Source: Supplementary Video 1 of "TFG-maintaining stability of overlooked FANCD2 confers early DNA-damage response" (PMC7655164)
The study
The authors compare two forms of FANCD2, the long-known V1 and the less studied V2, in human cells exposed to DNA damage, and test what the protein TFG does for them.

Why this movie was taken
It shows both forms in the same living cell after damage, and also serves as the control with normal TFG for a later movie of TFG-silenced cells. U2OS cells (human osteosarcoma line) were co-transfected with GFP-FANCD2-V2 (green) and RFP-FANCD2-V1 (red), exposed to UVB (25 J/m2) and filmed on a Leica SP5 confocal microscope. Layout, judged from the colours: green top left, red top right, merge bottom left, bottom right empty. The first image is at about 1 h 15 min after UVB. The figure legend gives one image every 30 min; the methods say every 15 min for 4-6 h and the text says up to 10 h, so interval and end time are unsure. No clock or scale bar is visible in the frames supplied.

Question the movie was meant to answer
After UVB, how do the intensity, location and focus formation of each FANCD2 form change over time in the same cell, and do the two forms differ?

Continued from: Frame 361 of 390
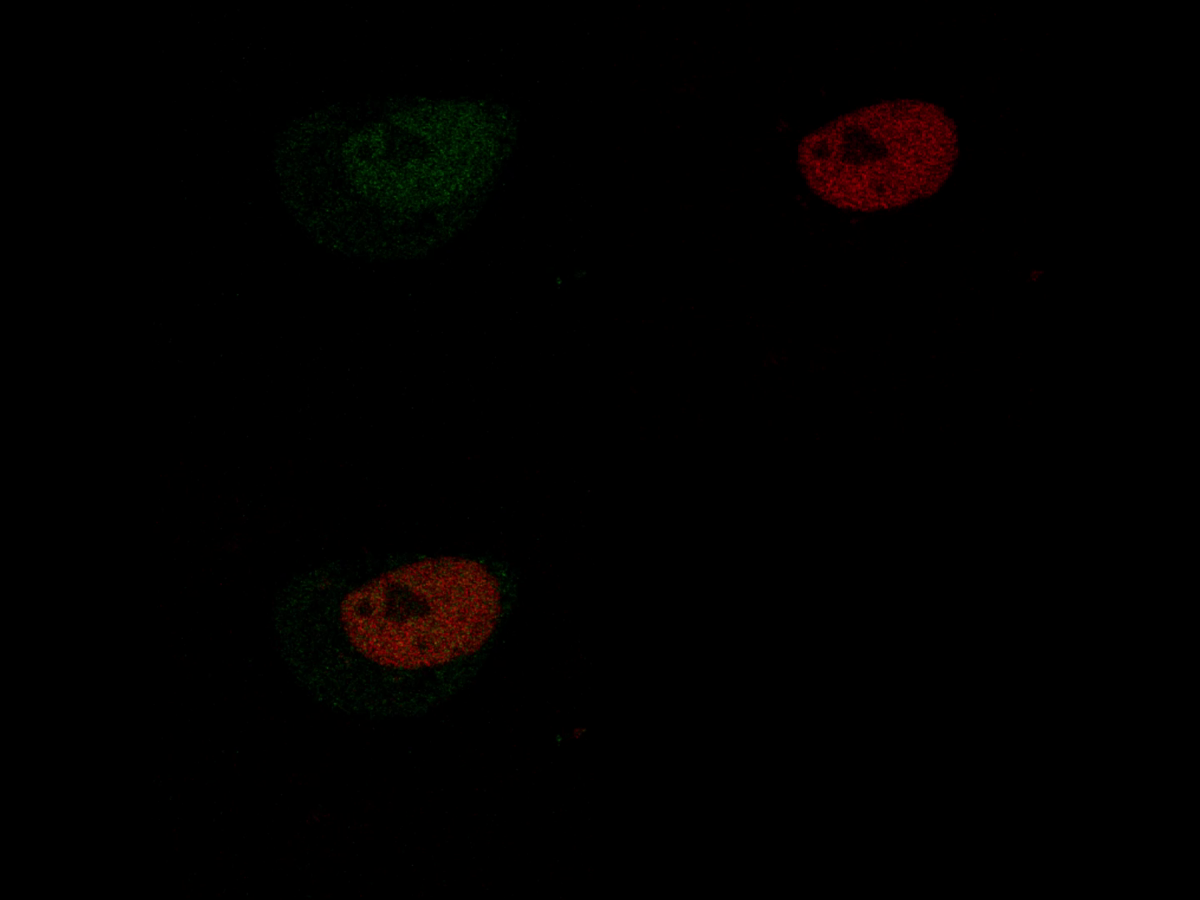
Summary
After UV damage, cells can load FANCD2 at stalled forks, where crowded protein appears as foci (known from other work, for UVC: PMC3554758). In this U2OS cell, from about 1 h 15 min after UVB, RFP-FANCD2-V1 is nuclear, while GFP-FANCD2-V2 occupies nucleus and cytoplasm, with many cytoplasmic puncta. One imaging step later (about 1.5 h at 15-min intervals or 1.75 h at 30-min intervals), the nuclear signal has doubled for V1 and risen by over a third for V2, though a plane shift probably contributes. By frame 91 (about 2 or 2.75 h), nuclear V2 is falling from its peak while V1 holds. By frame 211 (about 3 or 4.75 h), V2 is faint in both compartments, with puncta outlasting the haze. Thereafter cytoplasmic V2 fades faster than nuclear V2. At frame 361 (about 4.25 or 7.25 h), nuclear V2 shows about 15% of its peak signal and cytoplasmic V2 about a tenth of its starting signal, whereas V1 still fills the nucleoplasm at just under 60% of its peak. The cell loses its tail and rounds, but the nucleus shows no apoptotic condensation.

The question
The movie answers partly. The forms differ clearly in location throughout: V1 is nuclear, V2 is in both compartments (frames 1 and 91). Their signals also differ in time course: after an early apparent nuclear rise in both (frames 1 to 31), V2 falls steeply while V1 falls slowly (frames 91, 211, 271 and 361). Neither form makes distinct nuclear foci in any image, although nuclear spots of at least twice their surroundings are plain in another of the paper's movies (Supplementary Video 3); weaker foci could be missed, and later ones would fall after the end. The different decline may not be biological: the GFP signal fades strongly in all six movies of the paper, whatever the cell, so bleaching is a serious explanation for much of V2's loss. One cell, different fluorophores, a shifting plane and no pre-UVB or unirradiated record also prevent attributing these changes to damage or to V2 degradation.

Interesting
1. V2 forms cytoplasmic puncta that change position between images and, up to about frame 211, keep their signal better than the haze around them. Since TFG is known from other work to act at ER exit sites (PMC6488642), they might be associated with these, or be other vesicles or overexpression aggregates. The puncta are certain; their identity is not. Staining for SEC31, TFG and endosomal markers, with endogenously tagged V2 and faster imaging, would test this.

2. Late in the movie, nuclear V2 fades more slowly than cytoplasmic V2: from frame 211 to 361 the nucleus loses about half and the cytoplasm about two thirds. Chromatin binding or continuing import could retain it. A display cut-off of dim signal is unlikely to be the cause, because the dark nucleolar areas keep nearly the same share of the nucleoplasmic V2 signal throughout. Confidence is moderate, because changing focus alters how much cytoplasm is sampled. Nuclear FRAP, cycloheximide or proteasome inhibition, and z-stacks with swapped tags and unirradiated controls would separate retention, turnover and bleaching.

3. The probably nucleolar V1-poor areas change from separate patches to a larger joined one, which becomes more compact by about frame 211. This could be nucleolar fusion or stress, since UV is known to inhibit ribosomal transcription and disrupt nucleoli (PMC3595268). Confidence is low, since a single moving section could produce it. Three-dimensional imaging with fibrillarin and nucleophosmin markers, with and without UVB, would test it.

